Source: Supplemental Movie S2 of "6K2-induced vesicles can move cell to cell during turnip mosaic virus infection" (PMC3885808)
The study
The authors use live confocal imaging of Nicotiana benthamiana leaves to study 6K2, a membrane protein of turnip mosaic virus (TuMV) that induces vesicles linked to viral replication, and where these vesicles go in infected tissue.

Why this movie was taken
It follows vesicles from one chosen cell in real time. Cells are infected with TuMV producing 6K2:mCherry-tagged vesicles and also express 6K2 fused to photoactivable GFP (6K2:PAGFP), delivered by agroinfiltration. PAGFP becomes brightly green only after pulses of a 405 nm laser, aimed at a region of one cell. Green is activated 6K2:PAGFP; grey is bright field, which shows the cell borders. The red mCherry channel does not appear in the frames seen. Single panel, apparently a close-up; 40X objective, one image every 3 s. The clock appears to be min:s (02:03 on the last frame); the first frame has no clock and may precede activation (unsure). Scale bar 10 µm.

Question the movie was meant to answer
What do the activated green structures do over time, and where are they relative to the cell borders?

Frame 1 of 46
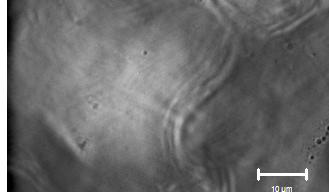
These are Nicotiana benthamiana leaf cells, probably epidermal pavement cells, whose lobed outlines lock together along a shared wavy wall, seen here as curved parallel lines sweeping between two neighbours. In such cells a large central vacuole presses the cytoplasm into a thin layer against the wall, and actin filaments with myosin motors keep ER, Golgi and other organelles streaming through it. Plasmodesmata, too fine to resolve here, cross the wall and join the cytoplasm and ER of adjacent cells.

TuMV exploits this system. From other work, its small membrane protein 6K2 remodels ER-derived membrane into vesicles that carry viral RNA and replication proteins, and these travel along actin. The experiment will switch on 6K2:PAGFP in one cell with 405 nm pulses, so that any later green signal marks 6K2 from that cell and its position can be judged against the wall.

No activated 6K2:PAGFP is visible yet, consistent with a frame taken before the pulses, though bright field alone cannot show whether the cells hold unactivated protein or mCherry-tagged vesicles. The few small dark granules in both cells are probably organelles or other cytoplasmic particles; nothing identifies them as viral. Movement cannot be judged from a single frame.

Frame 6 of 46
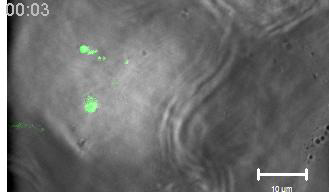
The 405 nm pulses have evidently switched on 6K2:PAGFP already present in the cell on the near side of the wavy wall. Light alters the PAGFP chromophore so that it absorbs blue excitation, so signal can appear within seconds without new protein. Only a faint speck shows at 00:00; by 00:03 there are two bright bodies, about 2 and 3 µm across, plus small puncta. A slight focus shift may add to this jump.

The signal is concentrated in discrete bodies, as expected for 6K2 held in virus-induced membranes; the larger ones are probably vesicle clusters. The largest lies where a granule group sat throughout the earlier frames, so that group may be a 6K2 body after all. The smaller body's broken tail could be vesicles moving during the scan, but one frame cannot show this.

No activated 6K2 is visible beyond the wavy wall. A faint streak beside the short oblique border cannot yet be assigned to a cell.

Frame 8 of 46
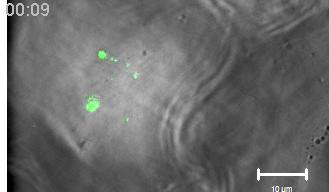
The smaller 6K2 body is being carried through the cytoplasm toward the wavy wall, while the larger one stays almost in place. The smaller body covers about 4 µm in 6 s, roughly 2 µm per 3 s step (about 0.7 µm/s). The walls and a dark granule nearby do not shift, so this is local transport rather than sample drift. Its steady, directed run fits myosin-driven movement along actin, known for 6K2 vesicles from other work, although the body could be riding in a streaming strand. The larger cluster may be tethered or lie outside that stream.

The fragments called a tail earlier actually lie ahead of the body, so they may be small vesicles sharing its track. The other puncta rearrange too much between scans to follow individually, and one now appears nearer the wall, by movement or by entering focus.

The streak by the oblique border has nearly vanished, so it was transient. No activated 6K2 is visible beyond the wavy wall.

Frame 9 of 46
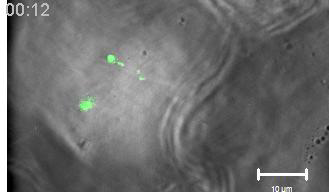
The cell now carries its 6K2 bodies in opposite directions. The smaller body advances another 2 µm or so toward the wavy wall, keeping its earlier pace (about 0.7 µm/s). The larger cluster shifts about 1.3 µm away from that wall while the walls and the dark granule stay fixed. That weakens the earlier suggestion that it is tethered; it may have been held only briefly. Opposed motion argues against one bulk flow carrying everything, and suggests separate actin tracks or strands, though actin is not labelled here.

The small fragments ahead of the smaller body have moved with it and now form a short streak nearly touching it. This supports a shared track, or perhaps a thin membrane connection. The leading puncta also appear to advance, if they are the same ones. The isolated punctum between the larger cluster and the wavy wall has disappeared, probably by leaving focus. All visible activated 6K2 remains several micrometres short of the wavy wall.

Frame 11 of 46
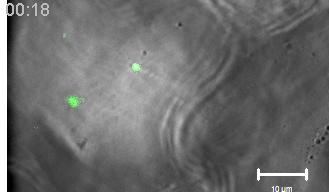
The cell keeps driving its two 6K2 bodies apart. The smaller one speeds up toward the wavy wall, covering about 2.2 µm in the first 3 s and 3.2 µm in the next (about 0.7, then 1.1 µm/s). The larger cluster moves steadily away at about 0.4 µm/s, so its early pause was brief and it is not firmly tethered. One dark granule stays put while another near the wall drifts slowly, which supports separate tracks or strands with different motor activity or local flow.

At 00:15 the streak ahead of the smaller body breaks into a row of puncta, favouring vesicles on a shared path over a continuous membrane thread. By 00:18 their PAGFP signal has gone, but pale specks persist in bright field about 3 µm ahead of the body. The puncta therefore probably moved on and out of the thin confocal plane, since bright field shows a deeper slice, rather than being absorbed; the body has not grown.

A faint new punctum appears on the cell's far side, probably entering focus. No activated 6K2 has reached the wavy wall.

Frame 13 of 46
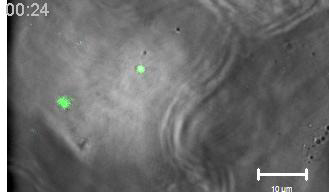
The cell has nearly halted the smaller 6K2 body while still carrying the larger cluster away from the wavy wall. The smaller body slows from about 1.1 µm/s to 0.3 µm/s in the first 3 s, then barely moves, stopping well short of the wall and a few micrometres from the dark granule that has not moved throughout. It has probably detached from its motors or track, or drifted into a quiet patch of cytoplasm. Such stop-and-go motion is common for plant organelles carried by actin and myosin.

The larger cluster continues at about 0.35 µm/s, slower than before, toward the oblique border. The other granule keeps drifting, so flow has not stopped cell-wide.

The faint far-side punctum shifts inward by roughly 1–2 µm per scan, if it is the same one, before blurring out. The pale specks ahead of the smaller body advance about 1 µm by 00:21 and fade by 00:24 without the body enlarging, so absorption remains unsupported and passage along a shared path fits better. No activated 6K2 is visible beyond the wavy wall.

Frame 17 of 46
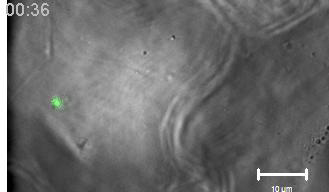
The cell resumes moving the smaller 6K2 body toward the wavy wall, then its PAGFP signal disappears while a matching pale particle runs on along the same line. From 00:24 to 00:30 the body creeps about 0.8 µm per scan (0.3 µm/s), so the near-halt was only a pause. At 00:33 a thin line crosses its last position and points toward the wall. A bright, unlabelled particle sits at its leading end, about 4 µm ahead of where the body was (1.4 µm/s), and moves nearly 1 µm farther by 00:36. This is probably the same body, carried along a cytoplasmic strand out of the thin confocal plane but still visible in the deeper bright-field slice. Without label its identity is inferred, and another organelle on that strand is possible. Loss within one scan argues against gradual bleaching.

A faintly labelled punctum from the far side follows along nearly the same line at about 1.3 µm/s on average, if it is one punctum, supporting a shared track. Unlabelled strands or organelles also shift near the far side, so the cytoplasm is actively rearranging.

The larger cluster slows to about 0.13 µm/s and looks smaller by 00:36, perhaps as it leaves focus. No activated 6K2 is visible beyond the wavy wall.

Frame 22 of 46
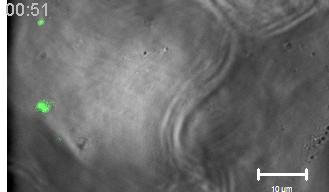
The cell carries 6K2 along a visible strand on its far side, while the pale particle that took over the smaller body's path nears the wavy wall. At 00:39 a new body, about 1 µm across, lights up on the straight far-side strand and moves about 3 µm by 00:42 (roughly 1 µm/s) as the strand leaves view. It then barely moves through 00:51, having perhaps lost its motors or track. It probably entered focus.

The pale particle advances in uneven steps, about 2 µm by 00:39 and then less than 1 µm per scan, reaching the inner lines of the wavy wall by 00:45. By 00:48 it is barely traceable, and afterwards it is lost among those lines. It carries no visible PAGFP, so it remains only a candidate for the vanished 6K2 body, but its course and stop-and-go steps match. Weak signal over a far-side granule fades, so that granule's 6K2 content is doubtful.

The larger cluster is almost still until 00:39, then moves again, at up to about 0.4 µm/s, toward the end of the oblique border before slowing. Its larger, stronger signal at 00:51 suggests that its earlier shrinkage was a focus effect. A faint punctum beside that border is too weak to assign to a cell. Nothing activated shows beyond the wavy wall.

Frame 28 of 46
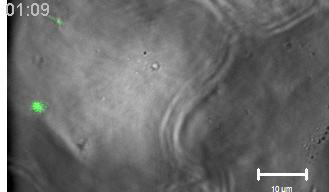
A pale, unlabelled body appears within the wavy wall's outermost pale band, waits there, then emerges on the neighbour's side. It shows from 00:57, with a smaller companion about 2 µm away along the wall, and stays put through 01:06. At 01:09 both are gone, and a pale body interrupts the wall's outer dark line about 2 µm away. This is the first sign of something passing from the wall into the neighbour, perhaps the particle that approached earlier, although about 6 µm and 9 s separate their sightings. Pausing at the wall would suit docking near plasmodesmata, but that is a guess. Bright field also cannot exclude an organelle in the neighbour's own cytoplasm above or below a slanting wall.

The far-side 6K2 body advances about 3.5 µm toward the wavy wall in bursts, with halts around 01:00 and 01:09. It reaches the site of a faint punctum by 01:06 and becomes dimmer and drawn out; fusion, shared docking or focus loss could explain this. The larger cluster moves under 1 µm by 00:57, then barely shifts. Another unlabelled round particle drifts at a steady 0.2 µm/s, so transport remains local.

The punctum beside the oblique border brightens at 00:54 on its shadowed side, then vanishes by 01:00. No PAGFP signal shows beyond the wavy wall.

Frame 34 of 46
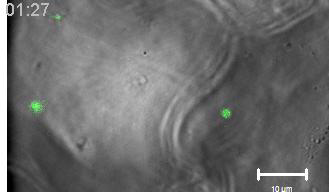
An activated 6K2 body now shows beyond the wavy wall for the first time, apparently in the neighbouring cell, and it is the pale body that has just left the wall. From 01:12 that body separates from the neighbour's edge and moves inward at about 0.2–0.3 µm/s, becoming rounder. At 01:21 it gains weak PAGFP signal. By 01:24 it is bright, about 2 µm across, and has moved about 2 µm, then slows.

Lighting up in place within seconds probably means that a body already carrying activated 6K2 entered the confocal plane, since bright field shows a deeper slice.

This fits 6K2 moving between cells: a pale body approached the wall, another sat within it, and one emerged. The link is incomplete, because the approach and the wall stop are separated by a gap and nothing was labelled from 00:33 to 01:18. A body this large should not fit intact through a normal plasmodesma, so smaller units might pass and regroup. Stray 405 nm activation in the neighbour, an organelle of the neighbour lying against a slanting wall, or an overlapping lobe of the activated cell also remain possible.

In the activated cell, the larger cluster stays nearly parked, the far-side body flickers without advancing, and the round unlabelled particle keeps drifting at about 0.2 µm/s.

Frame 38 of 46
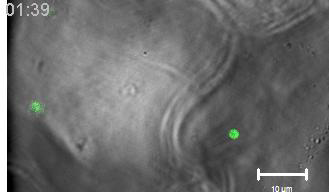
The apparent neighbouring cell now carries its activated 6K2 body in bursts: almost still until 01:30, then about 0.5, 0.3 and 0.8 µm/s in successive scans. It ends some 4.4 µm farther on, having moved mostly parallel to the nearby stretch of the wavy wall and slightly deeper into the cell, while the wall stays fixed. This resembles the stop-and-go motion in the activated cell, probably myosin-driven transport along actin or a streaming strand. The body stays compact, about 2 µm across, so it shows no sign of breaking up. Movement farther inside makes an overlapping lobe somewhat less likely, but neither that nor stray activation is excluded.

In the activated cell, the larger cluster remains parked and loses about a quarter of its signal. After 01:30 the far-side body dims and apparently shifts back from the wavy wall by nearly 2 µm; the time stamp partly covers it, so its fading cannot be read as loss. A curved line meeting the wavy wall sharpens, perhaps a cytoplasmic strand or vacuolar membrane fold, but carries no visible 6K2. The unlabelled particle keeps its slow drift.

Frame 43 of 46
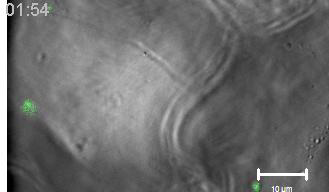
The apparent neighbouring cell now makes its fastest transport of an activated 6K2 body. The body covers about 12 µm, accelerating from 0.8 to roughly 1.5 µm/s by 01:45, holding about 1.2 µm/s, then braking to 0.25 µm/s by 01:54. So long and directed a run rules out diffusion for a body this size and fits myosin-driven movement along actin or streaming. Its course leads away from where it first appeared, so an overlapping lobe of the activated cell becomes less likely, though stray activation remains possible. Its dimmer, smaller signal after 01:39 probably reflects partial focus loss, and it stays compact.

In the activated cell, the larger cluster creeps about 1.5 µm farther from the wavy wall (0.1 µm/s), so it is not truly parked. The curved line straightens and swings past the dark granule, as a remodelling cytoplasmic strand would, without visible 6K2. That granule's complete stillness suggests it may be debris outside the cytoplasm, making it weak evidence for local transport.

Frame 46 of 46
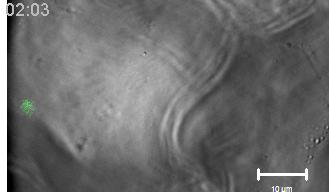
The apparent neighbouring cell carries its activated 6K2 body out of view: only a pale trace remains at the field edge at 01:57, about 1 µm farther along its course, and then nothing. Since the body was already close to that edge, it most likely left the field rather than broke up, so its fate is unknown.

In the activated cell, the larger cluster barely moves and its signal thins, through bleaching or slight focus loss. A faint far-side punctum also disappears by 02:00. The presumed strand swings 1–2 µm away from the dark granule, then blurs and seems to split by 02:03, while the granule stays fixed. Cytoplasmic remodelling therefore continues around the halted cluster.

Overall, the activated cell's 6K2 bodies move independently, in runs and pauses. The body that travels beyond the wavy wall can be traced back in bright field to a pale body that sat within the wall and stepped out on the neighbour's side. A similar pale particle had run toward the wall from where the smaller 6K2 body lost its signal. This supports intercellular movement more strongly than the label alone, but the gap between those sightings and the absence of label at the wall leave the body's origin unproven, and stray activation remains possible.

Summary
TuMV 6K2 remodels host membranes into vesicles linked to replication, and from other work these travel along actin. Here, after 405 nm activation, 6K2:PAGFP marks two bright bodies plus puncta in one leaf cell by 00:03. Concentration in bodies fits membrane-held 6K2; the larger bodies are probably vesicle clusters.

The cell moves these bodies independently. The smaller one runs toward the wavy wall at 0.6–1.1 µm/s until 00:18, pauses short of it and creeps on. Its label vanishes at 00:33, but a pale unlabelled particle continues along its line to the wall's inner lines by 00:45. The larger cluster travels the opposite way, about 12 µm from 00:12 to 02:03, slowing from 0.4 to about 0.1 µm/s or less. Another body appears on a far-side strand at 00:39 and advances in bursts. Such runs and pauses suggest myosin-driven transport or streaming strands.

From 00:57 to 01:06 a pale body sits within the wavy wall's outermost band. At 01:09 one emerges on the neighbour's side, and at 01:21–01:24 it lights up with PAGFP. It then moves in bursts, runs about 12 µm at up to 1.5 µm/s, and probably leaves the field by 02:00.

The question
The movie answers this in large part. Activated 6K2 bodies move in runs and pauses, in different directions, and stay largely compact (frames 6–15, 18–28 and 33–43). Early on, all visible activated 6K2 lies on the near side of the wavy wall. From frames 32–33 (01:21–01:24), one body lies beyond it, apparently in the neighbouring cell, and travels there through frame 43.

Bright field adds a likely route: a particle approaches the wall (frames 16–21), a pale body pauses within it (frames 24–27), and one steps out on the neighbour's side (frame 28) and becomes the labelled body. This is consistent with 6K2 moving between cells. However, none of these stages carries PAGFP signal, and about 9 s separate the approach from the wall stop. Stray activation, an organelle of the neighbour lying against a slanting wall or, less likely, an overlapping lobe remain possible.

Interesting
1. The body beyond the wall is about 2 µm across, far wider than a plasmodesma normally admits, and the pale body pauses at least 9 s within the wall's image, with a smaller companion. Small units may cross and regroup, or the body may pass above or below the wall's visible line. The pause and exit are clear in bright field; identity and route are guesses. In other work, viral movement proteins widen plasmodesmata, but which form of potyvirus enters the next cell was still undetermined [PMC3789768]. Fast volumetric imaging with a plasmodesmal marker, plus activation controls without virus, would test this.

2. Nearby 6K2 bodies travel in opposite directions at 00:12–00:18 and pause at different times. Separate actin tracks, differing motor engagement or local streaming could explain this. I am confident of the motion, not the cause. TuMV spread between cells is reduced by actin-depolymerizing drugs and by dominant-negative myosin XI-2 and XI-K [PMC3789768]; actin and ER markers with the same treatments would show whether these runs depend on them.

3. The larger cluster slows near the end of the oblique border while an unlabelled particle elsewhere in the cell keeps drifting (01:09–01:27). It may be docking at cortical ER, a chloroplast or a wall; TuMV 6K2 vesicles do accumulate at chloroplasts in other work [PMC3656112]. The slowing is clear; docking is speculative. Organelle markers, viral RNA or dsRNA reporters and longer tracking could test whether it becomes a replication site.

